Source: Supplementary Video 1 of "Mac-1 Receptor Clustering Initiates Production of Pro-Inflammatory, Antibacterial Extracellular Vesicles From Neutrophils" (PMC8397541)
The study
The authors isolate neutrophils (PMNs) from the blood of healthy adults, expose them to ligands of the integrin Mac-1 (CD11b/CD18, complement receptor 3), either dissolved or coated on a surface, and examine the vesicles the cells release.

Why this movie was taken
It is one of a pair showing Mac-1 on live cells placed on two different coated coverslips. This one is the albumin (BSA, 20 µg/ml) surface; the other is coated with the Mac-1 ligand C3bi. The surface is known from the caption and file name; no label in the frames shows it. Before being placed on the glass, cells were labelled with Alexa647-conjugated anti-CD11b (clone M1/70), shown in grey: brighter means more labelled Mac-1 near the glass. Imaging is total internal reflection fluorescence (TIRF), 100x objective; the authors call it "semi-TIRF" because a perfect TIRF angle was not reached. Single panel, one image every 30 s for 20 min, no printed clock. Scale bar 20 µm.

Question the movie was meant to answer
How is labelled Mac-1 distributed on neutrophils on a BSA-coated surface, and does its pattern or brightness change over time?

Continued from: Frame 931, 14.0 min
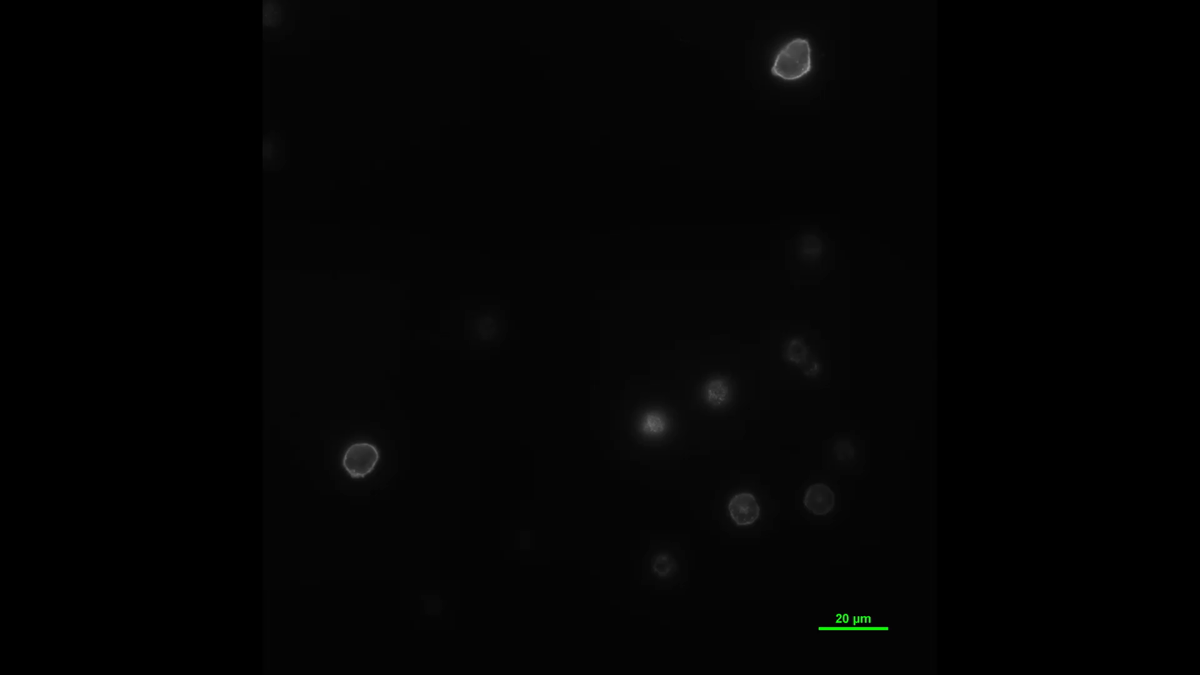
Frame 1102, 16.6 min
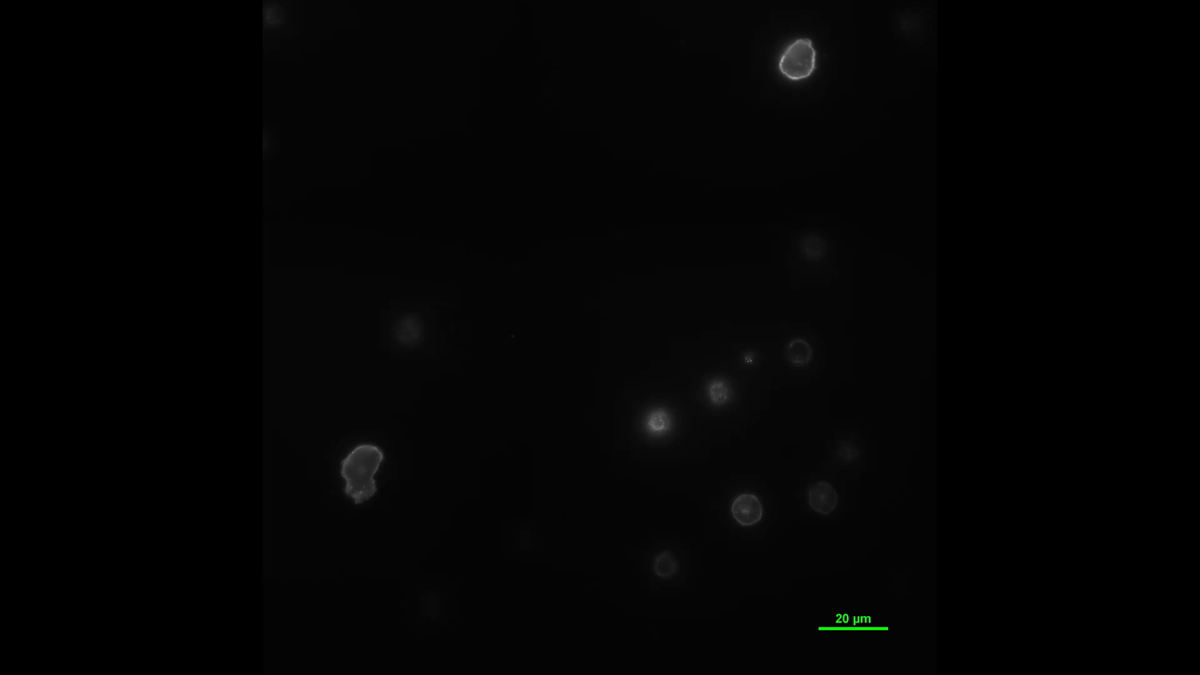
The former streak cell now makes the largest protrusion so far, showing that albumin does not prevent strong spreading. For about two minutes it enlarges gradually from 10 to 12–13 µm. Then, from 16.2 min and over two successive images, a ragged lobe pushes out and extends its contact to about 17 µm, while the opposite edge holds. It emerges where Mac-1 clumps had returned, suggesting that folded membrane there fed the protrusion. Actin polymerisation probably drove it: the ragged, clumpy outline looks more like a ruffling pseudopod than a smooth bleb. Since 13.7 min the contact has grown by about two thirds and its total Mac-1 signal by about half, and the lobe is no brighter than the rim, so nothing shows added Mac-1. The waist behind it leaves open whether the cell will advance or recoil.

The polarised neutrophil loses its bright corner and ruffles slightly at the other end. The dim disc extends a point at 14.9–15.4 min, then draws it back to an oval, keeping its central spot. Two small rings smooth to about 7 µm as their clumps fade, consistent with continued unfolding. A faint cell and the speckled contact each slide about 20 µm the same way; the speckled contact stops at about 16.2 min beside one of the mottled pair, while the faint cell is still loosely held.

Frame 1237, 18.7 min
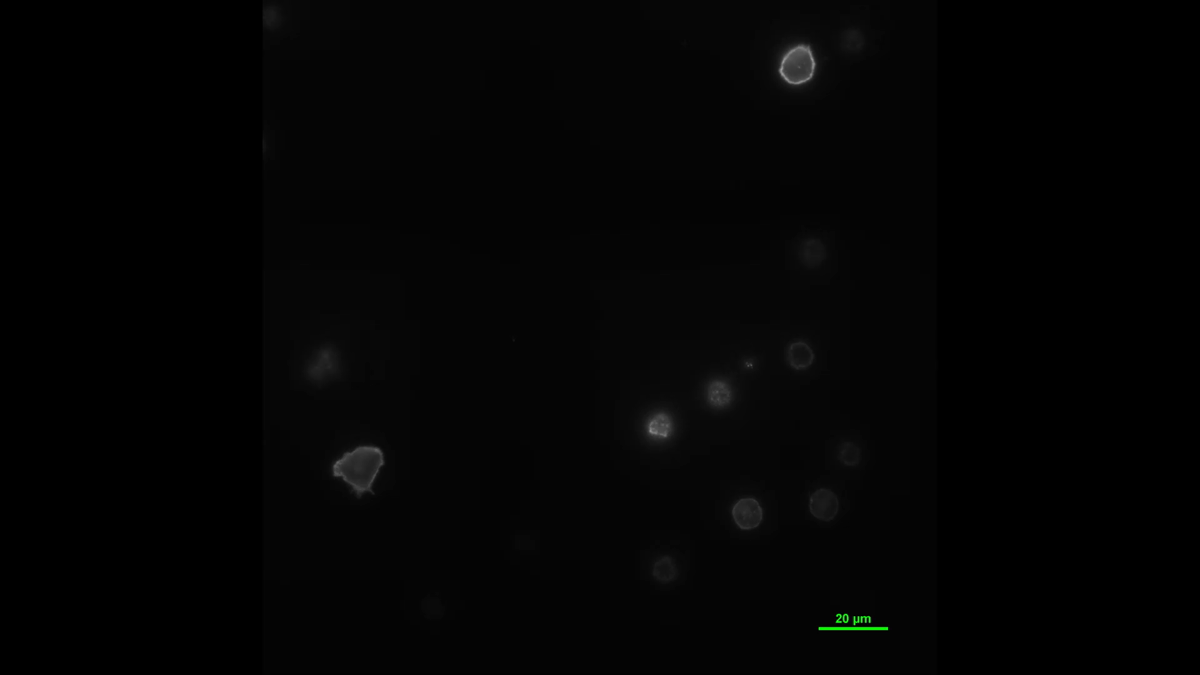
The former streak neutrophil withdraws its large lobe and redirects its protrusion, so its spreading on albumin still does not become migration. The lobe holds until 17.0 min, loses its waist by 17.3, and by 17.7 has shortened the contact from about 17 to 13 µm while the opposite edge stays put. Mac-1 gathers brightly along the retreating margin, probably as contracting actomyosin packs membrane, then thins again. A spiky fringe persists there, likely retraction fibres still stuck to the glass. From 18.4 min a new blunt point extends about 2 µm at roughly a right angle to the old lobe, probably from newly placed actin assembly.

The brightest of the mottled pair gains an angular, Mac-1-bright edge with less haze, perhaps starting to flatten despite its long delay. A dim neighbour forms a ring about 6 µm wide, and the two discs' central spots fade. One faint cell slides about 26 µm, its Mac-1 patches changing as if it tumbles or deforms while loosely held.

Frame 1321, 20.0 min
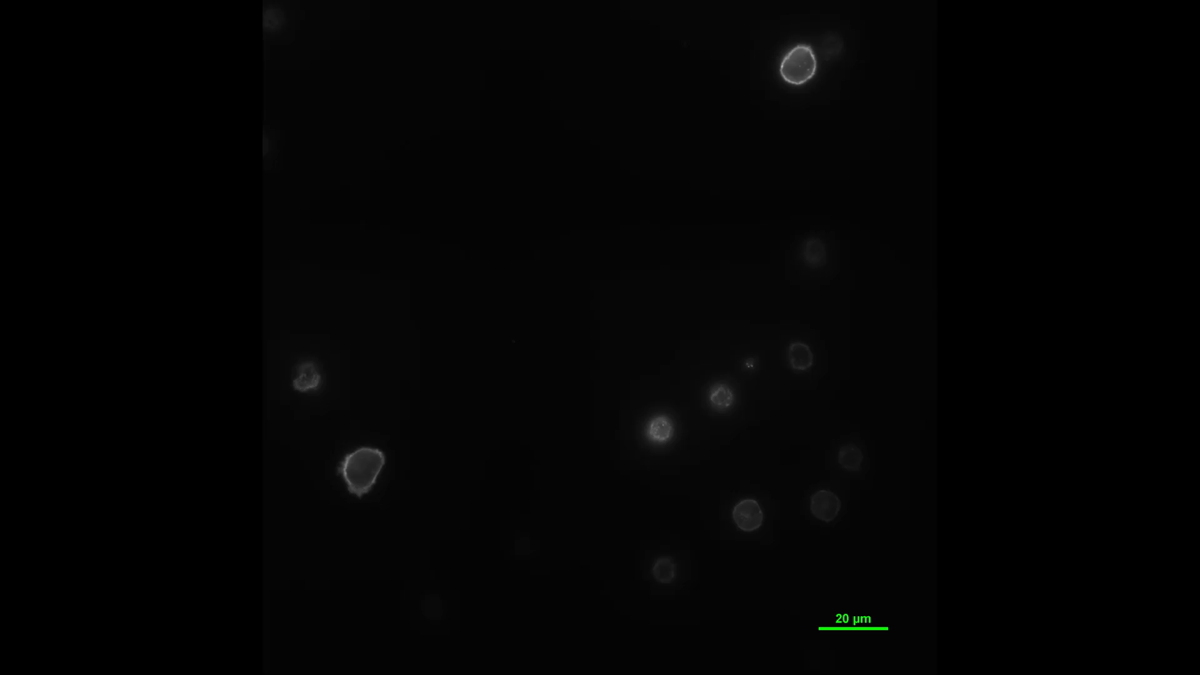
The former streak neutrophil gives up its newest protrusion too, so it ends the movie still probing around a fixed position on albumin. Its blunt point broadens by 19.1 min, with Mac-1 bright along its margin, then merges into a rounded edge by 19.6. That edge has pulled in about 2–3 µm by 20.0 min, leaving short spikes, while the opposite side holds. Contractile actomyosin probably drives the withdrawal, with spikes as retraction fibres. The fringe at the old lobe briefly gathers into a point, then blunts.

The faint cell that had been sliding now lands after a last 6–7 µm: Mac-1 sharpens first as a small clump, then as a folded crescent along one side, probably as membrane reaches the glass unevenly. Another faint cell drifts up to the polarised neutrophil, which does not respond visibly.

The brightest mottled cell loses its angular edge, so its suspected flattening was not sustained; its partner now forms a clumpy ring about 7 µm wide. The polarised cell keeps an egg shape of about 12 by 10 µm, its spreading apparently settled. On albumin, labelled Mac-1 mainly follows membrane shape, without obvious general brightening.

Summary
Neutrophils settling from suspension first touch albumin through small, mottled contacts. They can then flatten as membrane folds open and actin pushes the edge outward; folds and actin are inferred, since only Mac-1 is labelled. One cell has just landed at 0 min, becomes a ring-edged disc about 8 µm wide within one interval by 2.5 min, then creeps outward by another third in area until about 9 min. Others arrive and flatten one by one, often as abruptly (6.4–6.7 min). The brightest cell spreads to 12–13 µm by 7.9 min, gathers its Mac-1-rich end into a cap by 9.4 min, reopens it by 11.2 min and ends as a stable egg-shaped contact of about 12 by 10 µm. A second strong spreader, the former streak cell, extends to about 11.5 µm at 11.2 min and 17 µm at 16.6 min, but withdraws each time without migrating, probably by actomyosin contraction. Hazy cells meanwhile drift, mostly in a common direction, and some then stop and form small rings, so adhesion is weak at first in many. The bright mottled pair stays largely unflattened until about 20 min, when one shows a clumpy ring.

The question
Largely answered for pattern, partly for brightness. Labelled Mac-1 is mottled in small contacts (0, 6.7 and 10.0 min) and forms a thin rim around a dimmer, fairly even interior in strongly flattened cells (14.0 and 20.0 min). Clumps appear temporarily at folds, caps and retreating edges, and the first disc keeps a central spot from about 6.7 to 17 min. Lasting clusters across the contact are not evident. Total near-glass signal rises mainly with contact area: about 1.8-fold for a 2.1-fold larger contact in the first cell, and about 3-fold for a 2.6-fold larger contact in the former streak cell. The brightest cell is the exception, its signal per area rising by about 70% between 4.6 and 8.3 min, when its hazy underside came down to the glass. The first cell fades by about a quarter after 9 min, perhaps by bleaching. These figures come from compressed video and are approximate. The rim is not proof of enrichment, because side membrane seen edge-on in semi-TIRF could make it, and flattened cells on C3bi in the companion movie show a similar rim. Several cells there also keep broad, scalloped contacts, but the two fields are too small to compare rates. Mac-1 delivered later may be unlabelled. The label may also alter adhesion: M1/70 blocks Mac-1 function in mouse macrophages [PMC4481117].

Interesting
1. Mac-1 clumps gather as edges retract and thin as they expand (9.4–11.2 and 16.6–17.7 min), while total signal changes much less than area: from 10.0 to 11.2 min the brightest cell's contact grows by about a fifth and its signal by only 7%. They may mark reversible stores of folded membrane; in other work unspread neutrophils carry enough wrinkles for about 150% extra surface and lose them on spreading [PMC5575107]. Moderately confident; co-imaging a general membrane dye and actin would separate folding from integrin clustering, and myosin inhibition would test contraction.

2. The former streak cell extends repeatedly in different directions yet stays put (10.4–20.0 min). Protrusion may be uncoupled from traction, or polarity may be unstable without a guiding cue. The behaviour is clear in this cell, the cause uncertain. Traction force imaging, Mac-1 blockade and a chemoattractant gradient would test it.

3. A small speckled contact slides past a neutrophil, stops at about 16.2 min and remains only a few micrometres wide (8.9–20.0 min). It could be a cell fragment, a large vesicle or vesicle cluster, or a cell touching through a few membrane tips. A similar small, clumpy contact in the C3bi movie later spreads into a broad ragged sheet, which makes a whole cell plausible here too. Low confidence; brightfield imaging with membrane and DNA dyes would identify it.

